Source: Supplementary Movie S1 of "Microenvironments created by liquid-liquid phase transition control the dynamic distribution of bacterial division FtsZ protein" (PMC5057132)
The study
The authors mix purified E. coli FtsZ with pairs of crowding polymers that separate into two coexisting liquid phases, either in bulk or inside cell-like water-in-oil droplets coated with E. coli lipids, and test where the protein is found. FtsZ assembles into filaments when GTP is added; crowders make filaments bundle. No living cells are filmed.

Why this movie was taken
It follows the same lipid-coated droplets over time after GTP addition. Droplets of different sizes contain PEG and dextran 500. Green is FtsZ carrying Alexa 488; the matching figure also labels PEG in red, but only green is seen in the frames supplied. The matching figure gives a 3:1 PEG/dextran ratio, 6 µM FtsZ and 0.75 mM GTP. Single panel, confocal, 15 frames. Time zero is about 15 min after GTP addition; the legend gives 50 min in total, the methods one image every 3 min, so the exact interval is unsure. No clock or scale bar.

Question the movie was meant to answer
Do the form and location of FtsZ within the droplets change over time after GTP addition, and if so, how?

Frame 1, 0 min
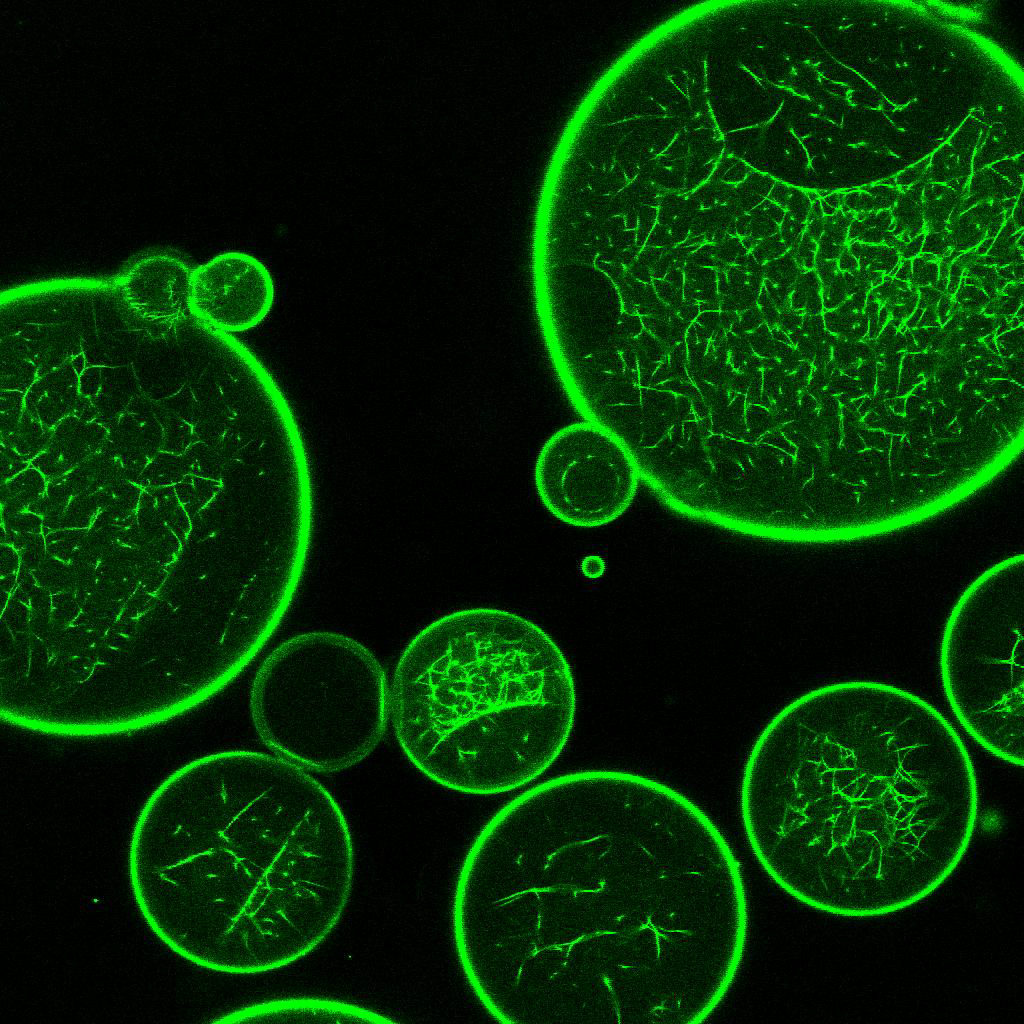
Each droplet is a minimal, cell-sized compartment in which purified FtsZ, a bacterial tubulin relative, can polymerise without any of its cellular partners. GTP binding lets FtsZ monomers join into single-stranded filaments, hydrolysis at the subunit contacts makes them turn over, and crowding by PEG and dextran pushes filaments sideways into bundles thick enough to resolve here. Because the polymers demix, FtsZ can choose between two liquids, their shared interface and the lipid boundary. The movie asks whether that choice, and the polymer form, holds as a finite GTP supply is consumed.

About 15 min after GTP addition, FtsZ is already assembled: Alexa 488-FtsZ forms bundles and branched networks in most droplets. One phase holds a dense mesh, probably the dextran-rich one, which FtsZ favours in related work, though PEG is not visible to confirm it. The other phase carries sparser bundles. Bundles also line the curved liquid-liquid boundary in the largest droplet and in a smaller one, and trace a ring inside another. FtsZ is strongly enriched at the lipid edge too, although its usual membrane anchors, FtsA and ZipA, are absent; crowding may drive this. Differences between droplets may partly reflect where the optical section cuts their phases.

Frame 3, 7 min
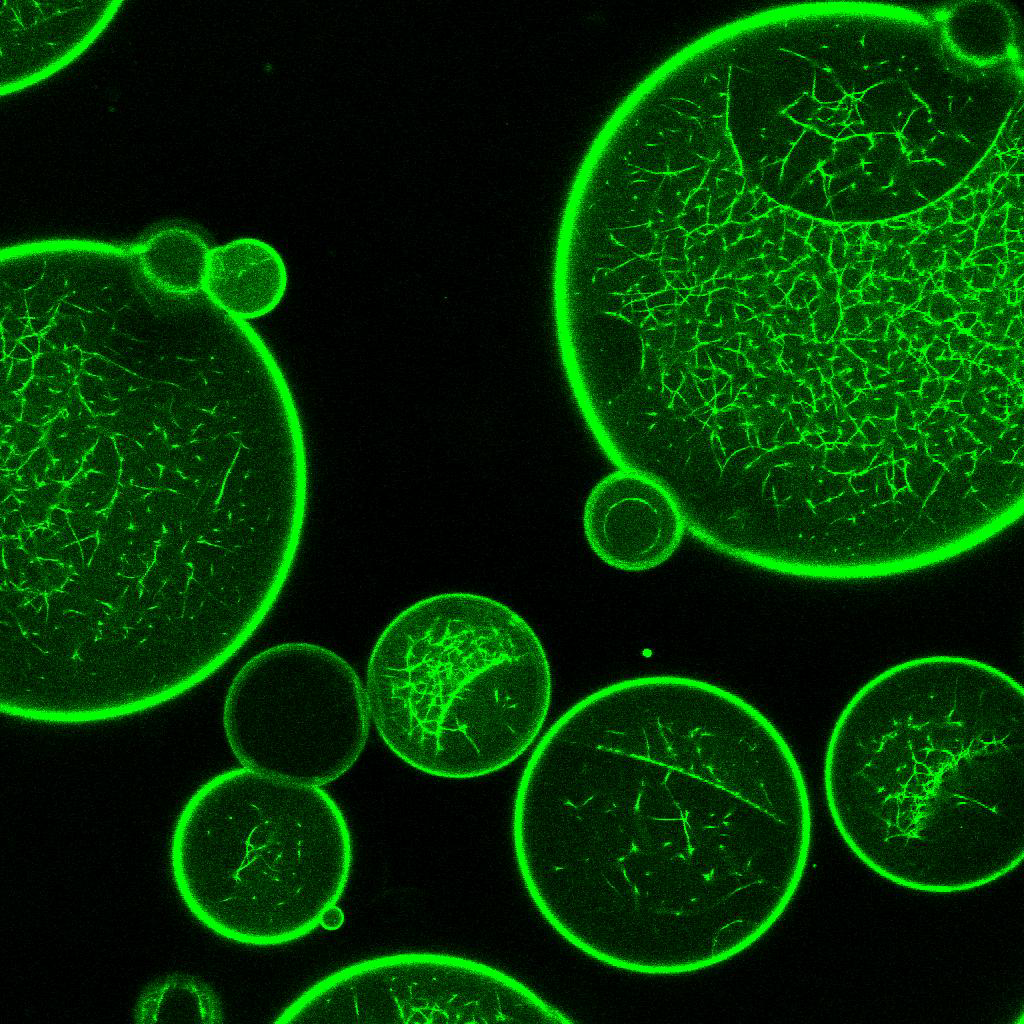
FtsZ stays polymerised and its network consolidates, so enough GTP probably remains to balance subunit loss through hydrolysis. In the largest droplet, the FtsZ-rich phase was already a partly linked mesh and gains about a fifth more bundle length per area by 7 min. The clearer change is in the enclosed phase, where sparse, mostly separate bundles join into a branched network. Bundles probably meet, stick laterally under crowding and anneal, while subunit exchange remodels them. Diffuse FtsZ brightens in both phases at the same time, so bundles are not growing visibly at its expense, and a shifted optical depth could explain part of the gain.

FtsZ also keeps its place at the boundaries. It marks the main liquid-liquid interface as a smooth, continuous curve, and the ring in the small attached droplet has filled from fragments into longer arcs. In the mid-sized droplet the mesh stays on one side of its interface even as that interface turns, so FtsZ moves with its phase. Lipid-edge enrichment persists. The droplet with fewer, shorter bundles also shows a smaller cross-section, so that loss cannot be read as disassembly.

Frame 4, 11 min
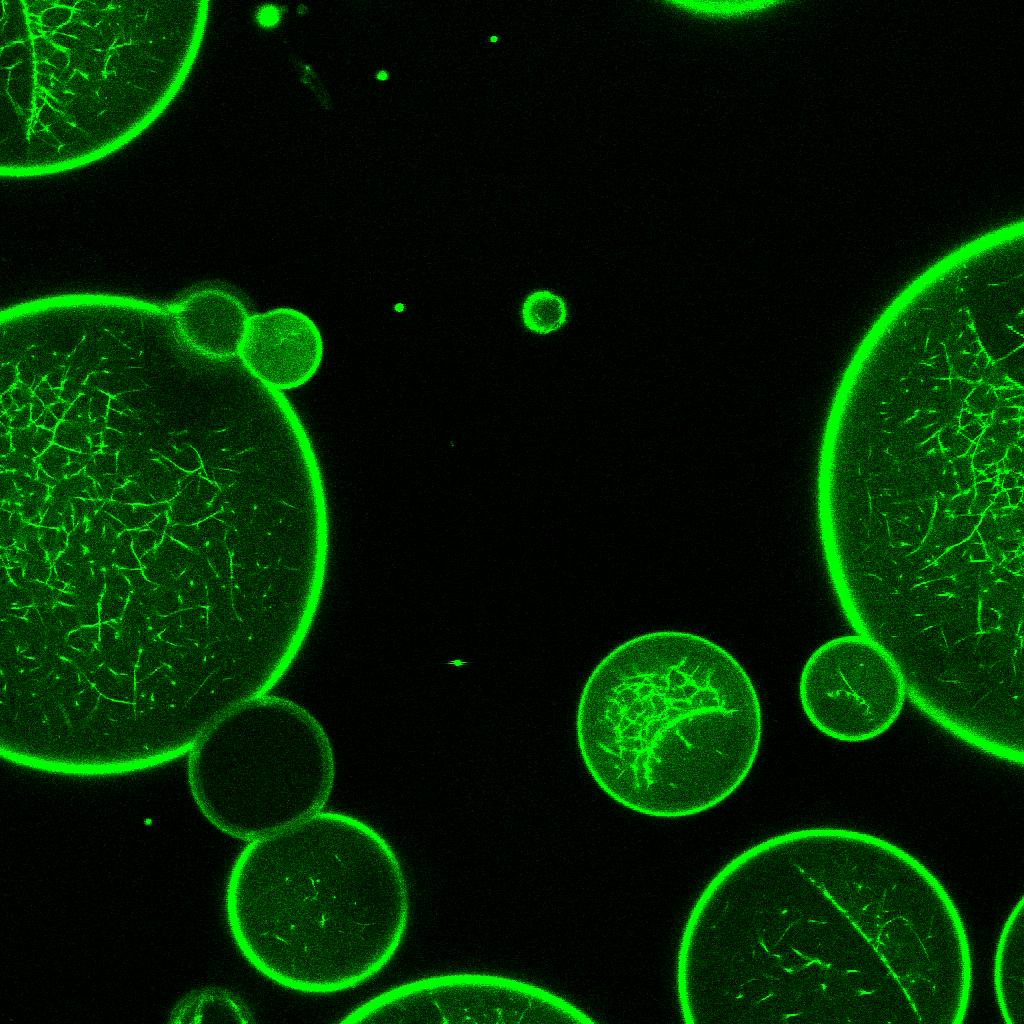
FtsZ remains assembled and phase-sorted, so GTP has probably not run out. The clearest gain is in the large droplet with the two small neighbours at its edge: short, separate bundles at 7 min now form longer, branched stretches, again consistent with lateral sticking and annealing, although a shifted optical section could contribute. The other large droplet has drifted partly out of view, so its smaller visible mesh does not indicate disassembly.

The mid-sized droplet is the best control, because its cross-section is unchanged. Its mesh stays on one side of the curved boundary, but the few bundles opposite thin out and diffuse FtsZ there brightens by about a third since 7 min, which may be the first sign of subunit release. In its larger neighbour the interface has turned, yet a continuous FtsZ line still follows it. A droplet newly in view has bundles branching from a similar line.

Small droplets vary more. The brighter of the two at the large droplet's edge keeps only faint bundles while its diffuse FtsZ rises. One ring has given way to short bundles, and another droplet's cluster to scattered fragments at similar cross-section; inner-phase movement, local disassembly or focus could explain either. The droplet with a weak rim still lacks bundles, perhaps because it encapsulated too little FtsZ.

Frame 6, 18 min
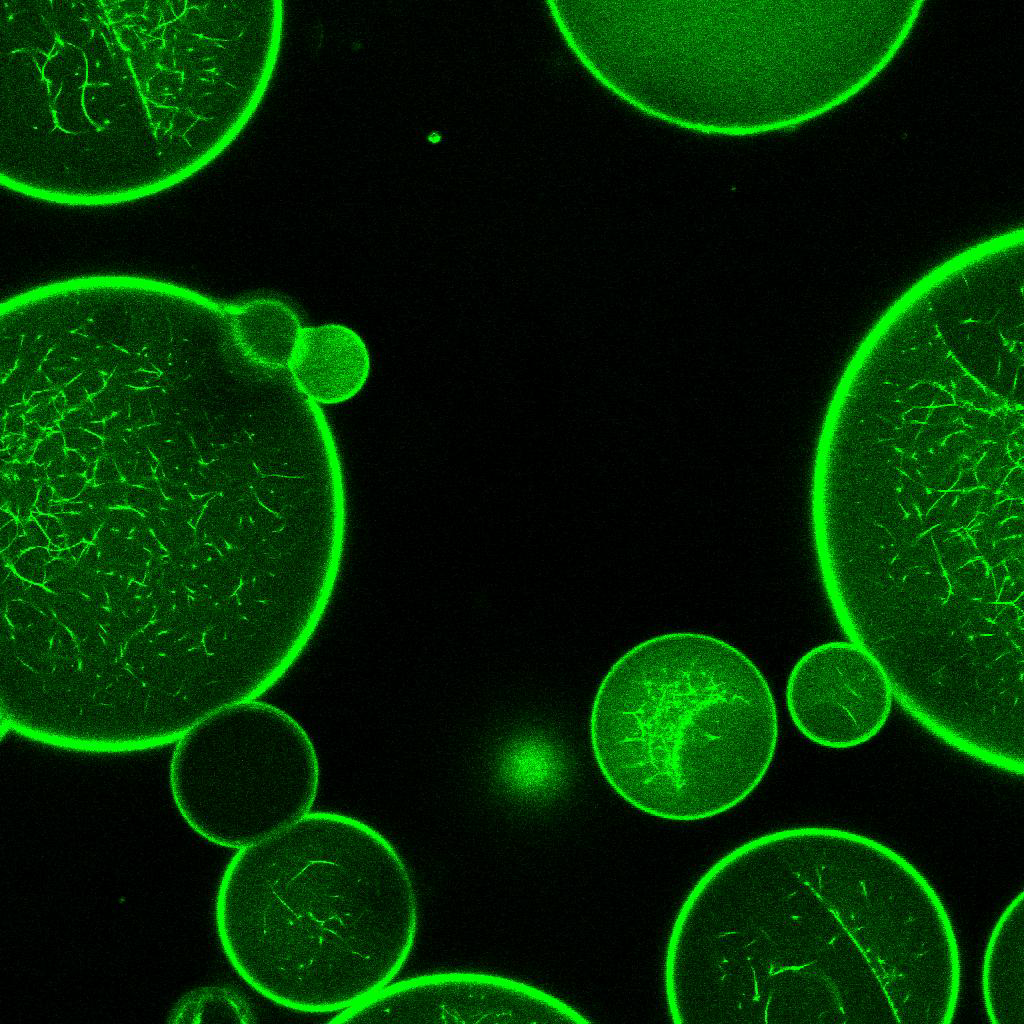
FtsZ is still phase-sorted, but its network has stopped consolidating and net loss has begun. In the large droplet with two small neighbours, bundle length per area falls by nearly a third between 11 and 18 min, leaving shorter, more separate bundles. The gain I attributed to annealing therefore did not last. The mesh in the opposite large droplet also thins, by about a fifth. As GTP is hydrolysed, subunit loss could begin to outpace addition; optical depth could still contribute in these large droplets.

Smaller droplets make the case stronger. The brighter of the two small droplets at the large one's edge loses almost all its bundles by 14 min, at similar cross-section, while its interior brightens evenly: the earliest disassembly in the field. In the mid-sized droplet, also at steady size, the area covered by bundles roughly halves, and diffuse FtsZ rises on both sides of the interface, so some released subunits probably cross it.

Loss is not uniform: the lowest droplet of the attached chain shows longer bundles, though in a larger cross-section, and its counterpart beside the opposite large droplet loses its bundles, then shows a few again, suggesting movement through focus.

Interface lines and lipid-edge enrichment persist. A droplet entering view holds diffuse FtsZ without resolvable bundles.

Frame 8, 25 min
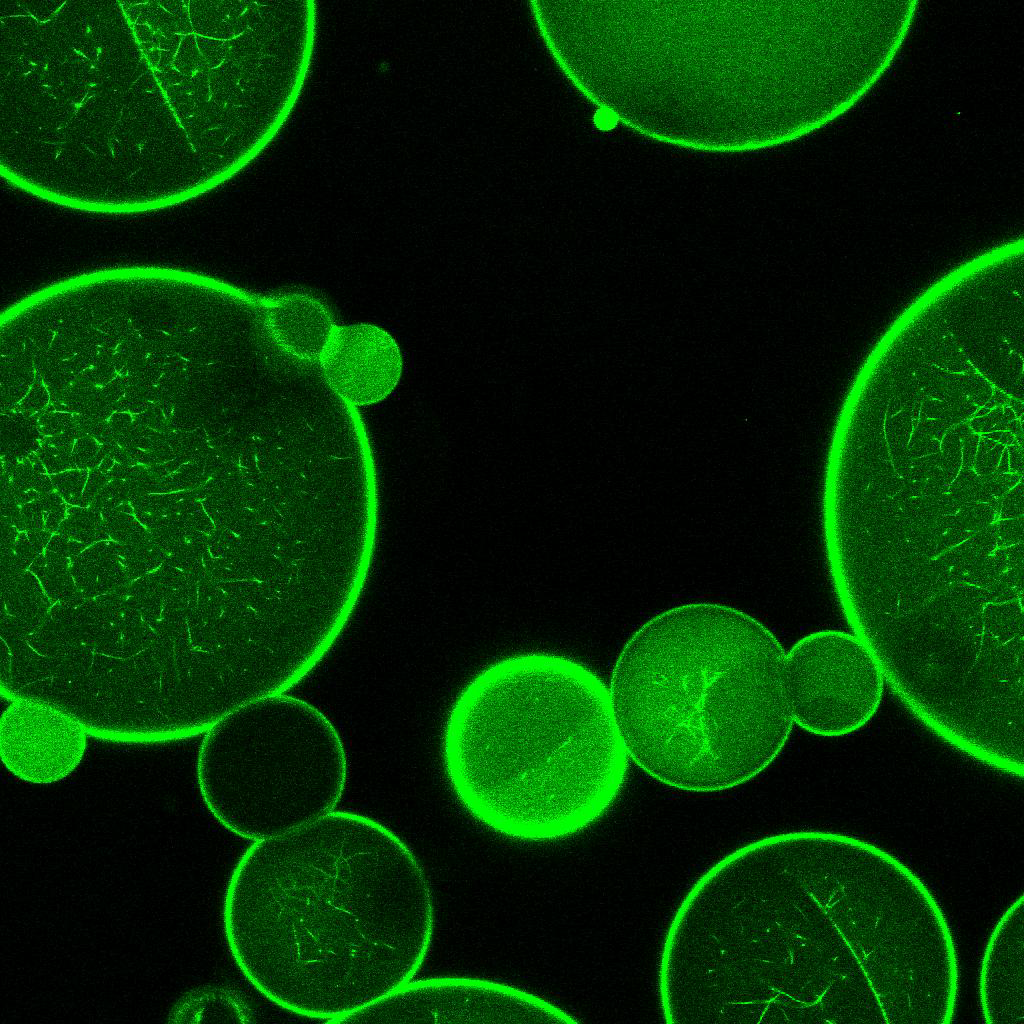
FtsZ is now in net disassembly across most of the field, most clearly in the mid-sized droplet. At an almost unchanged cross-section, its mesh shrinks steadily from a broad network to a few branched bundles, while diffuse FtsZ brightens. This strengthens the earlier reading: hydrolysis is probably lowering GTP and accumulating GDP, so subunits leave faster than they return. The released FtsZ does not all stay on the mesh side. Diffuse signal also climbs beyond the interface, and the difference between phases falls from about 1.8-fold to 1.3-fold, so most of the earlier enrichment was carried by bundles and the disassembled protein has a weaker phase preference.

The small neighbour also loses its last resolvable bundles at similar size and keeps only diffuse signal, so disassembly now explains it better than the focus movement I proposed.

Large droplets lag but are losing polymer too, with a quarter to a third less bundle length than at 18 min. Size is not the whole story: the dimmer lowest droplet of the attached chain, little larger than the mid-sized one, still spreads a branched network.

Interface lines persist. The lipid edge stays bright in large droplets but fades in the mid-sized one and barely exceeds the interior in the small droplet that lost its bundles first. FtsZ may be leaving those edges, though a section closer to the equator would also thin them. A droplet coming into focus has a strong rim, broadened by a cut near its cap, and a faint, broken interface line.

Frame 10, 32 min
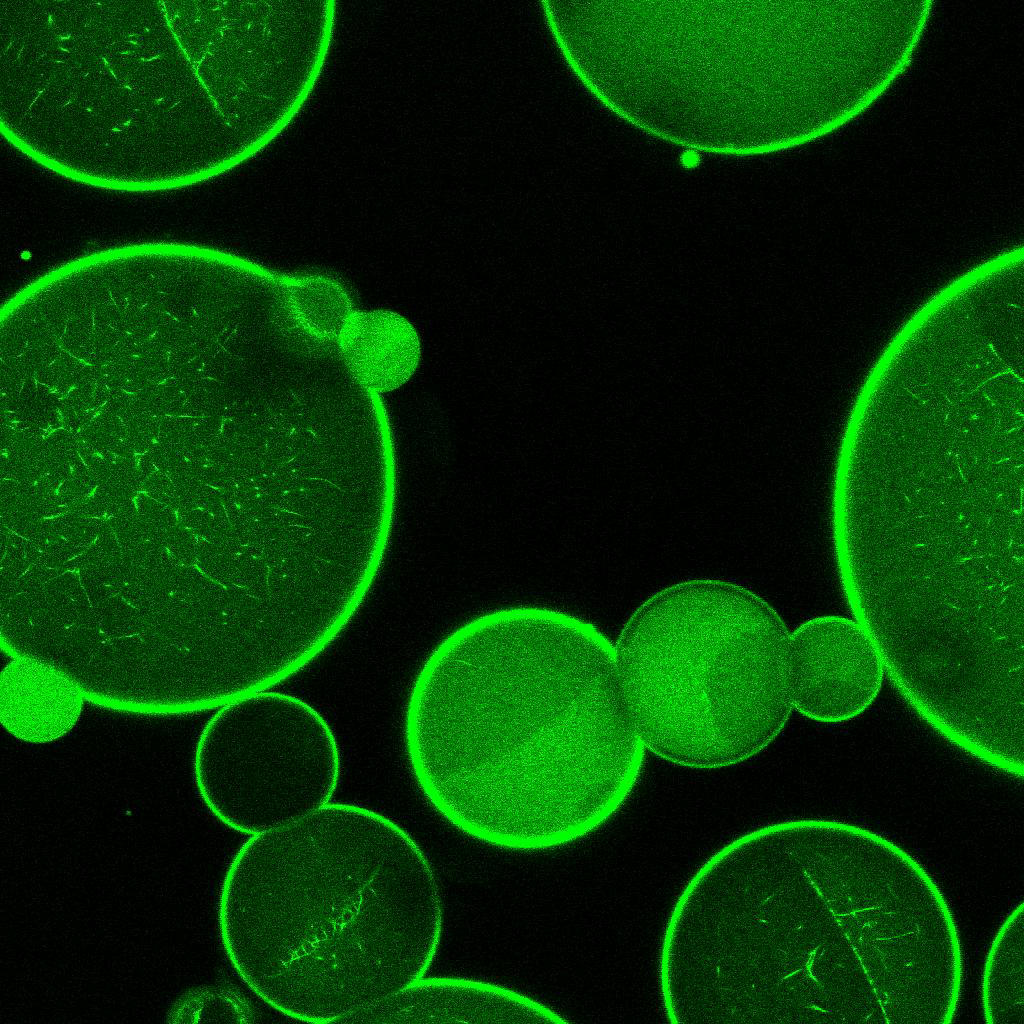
FtsZ disassembly is now nearly complete in the mid-sized droplet and well advanced in the large ones. The mid-sized droplet's mesh first shrinks to a narrow column of bundles along the liquid-liquid interface, then leaves only a faint trace there. Both phases fill with brighter, diffuse FtsZ, as expected if GTP depletion is releasing subunits that can cross the interface. The phases settle at about a 1.3-fold difference, so a modest preference outlasts visible bundles, whereas the interface line fades with the polymer. Its brighter neighbour likewise loses its broken interface line and keeps unequal diffuse FtsZ, but its cross-section grows by about a third in radius, so that loss is partly a different view.

In the large droplet touching this chain, the mesh breaks into sparse, short pieces, with about a third of the bundle length it had at 25 min. The large droplet with two small neighbours loses less, about a third, and keeps many short bundles over a brighter diffuse background.

The droplet in the other chain is only slightly larger than the mid-sized one but much dimmer, and keeps bundles, now gathered in a comb-like row probably at its interface. Size alone therefore does not set the timing; FtsZ content, and hence GTP consumption, may matter more. The lipid edge stays bright in the large and dim droplets, but weakens further in the mid-sized one.

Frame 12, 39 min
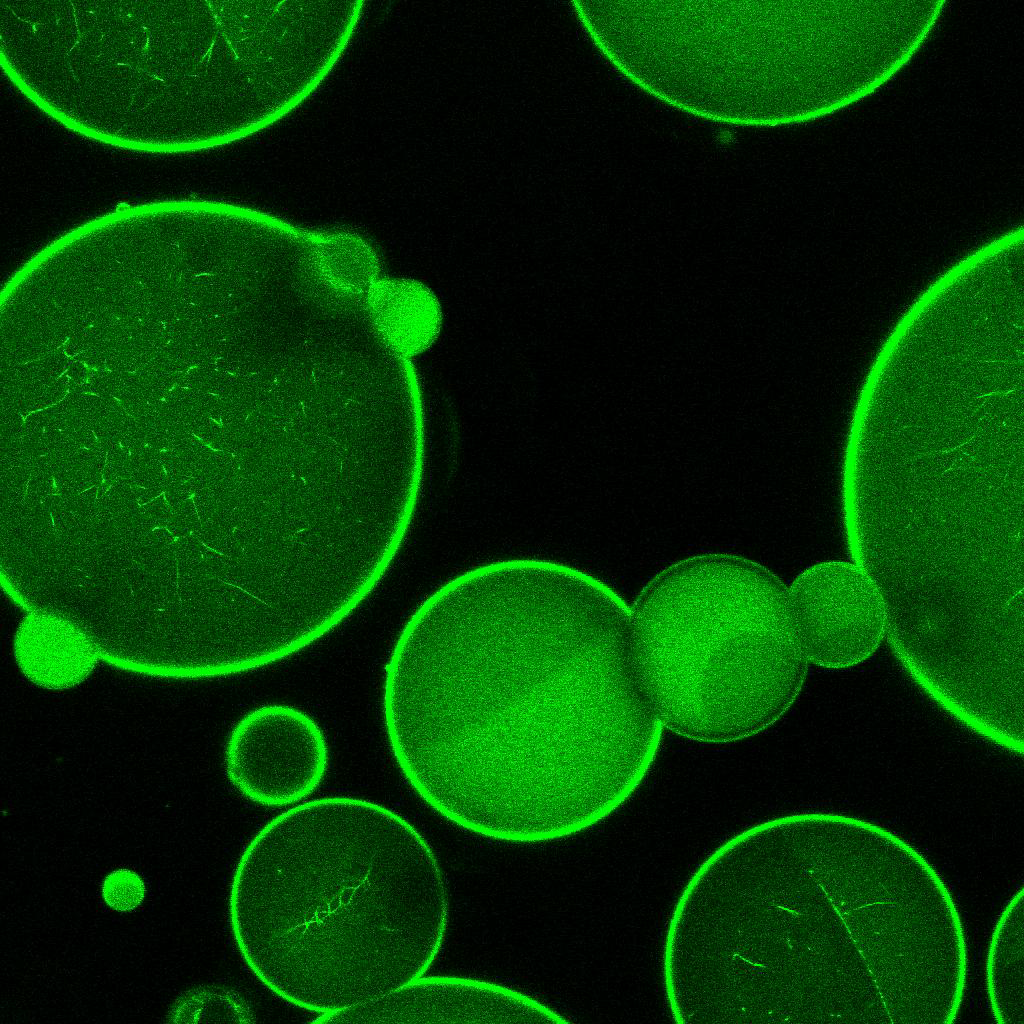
FtsZ disassembly continues in the large droplets, where subunit loss now clearly outpaces addition, as expected if GTP is running out. In the one with small neighbours at its edge, bundles at 36 min are briefly longer and linked on one side, with no overall gain, then by 39 min they are sparser across the section. Some bundles may still have been meeting and sticking, although depth could contribute. The opposite large droplet keeps only a few.

In the dimmer droplets, polymer at the liquid-liquid interface outlasts that beside it. In the lower droplet with a straight interface line, cross-section barely changes and most side bundles vanish, yet the line remains, thinner and beaded, along a visible step in diffuse FtsZ. The comb-like row also shortens but stays in place. Adsorption there may slow subunit loss or concentrate FtsZ; scattered bundles elsewhere survive too, so this is not a general rule.

The mid-sized droplet has lost its last interface trace. It and its brighter neighbour now hold only diffuse FtsZ, still about 1.3 times brighter in one phase of the mid-sized droplet, so partitioning of disassembled protein is stable. The mid-sized droplet's lipid edge is now dimmer than its interior, and the edge of the small droplet beside it weakens as well, while large and dim droplets keep bright edges. Bound FtsZ may have left, but the height of the section also affects edge brightness.

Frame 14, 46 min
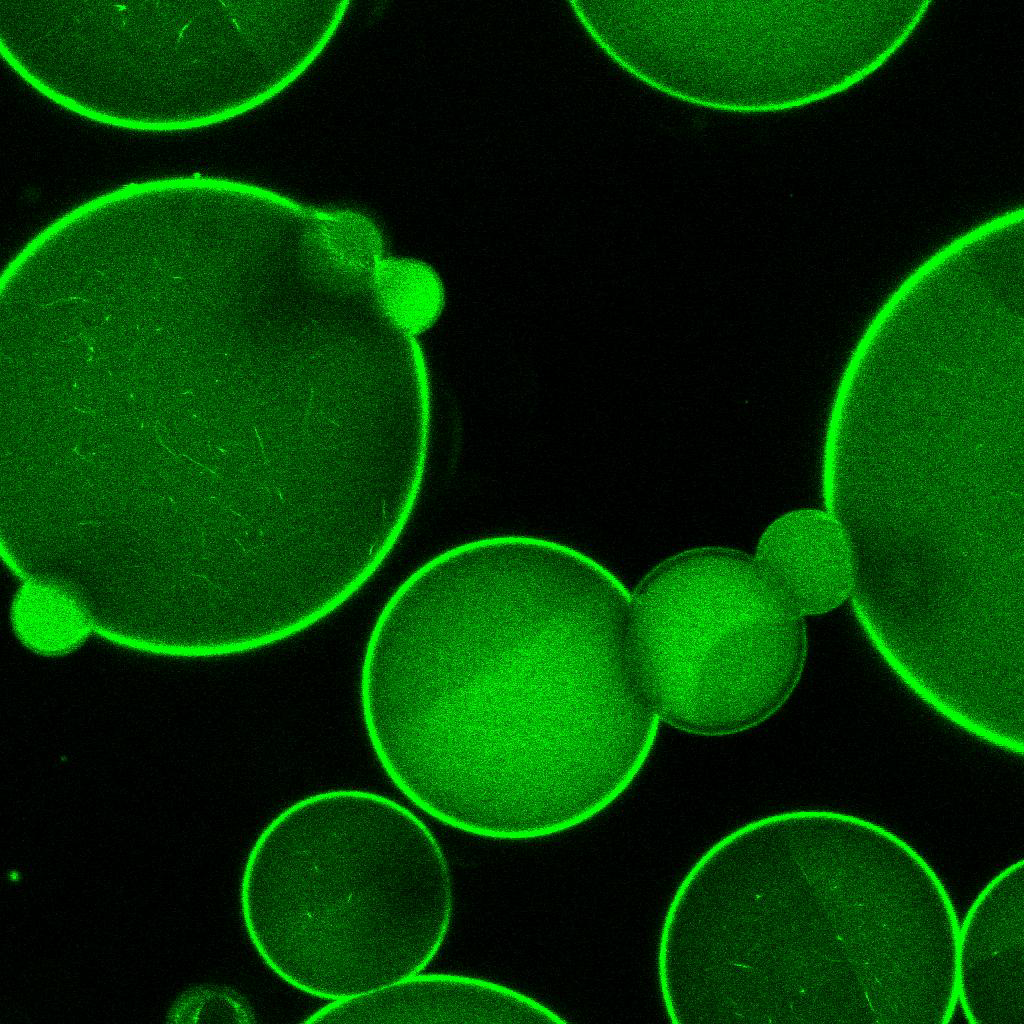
FtsZ is approaching full disassembly across the field, including at the liquid-liquid interfaces, which fits subunit loss running almost unopposed as GTP runs down. At similar cross-section, the comb-like row first shrinks to a short stretch at 43 min, then to a few specks. In the lower droplet with the straight interface line, the beaded polymer breaks into separate fragments. Interface adsorption may therefore delay subunit loss without preventing it. Scattered bundles in the large droplet with small neighbours still persist, though thinner and much sparser. The opposite large droplet has almost none.

As its polymer line breaks up, the lower droplet keeps a diffuse FtsZ level about a third higher on one side of the boundary, the same difference as before. The mid-sized droplet and its neighbour also stay unequal. Released subunits or unresolved oligomers thus keep a phase preference that does not depend on the interface line.

Strong lipid-edge signal persists in some droplets without visible bundles, including the bright neighbour and the one that never showed any, so this enrichment does not need large bundles, although short membrane-bound polymers cannot be excluded. It is not universal: the edges of the mid-sized droplet and two smaller ones stand out little or not at all from their interiors in this section.

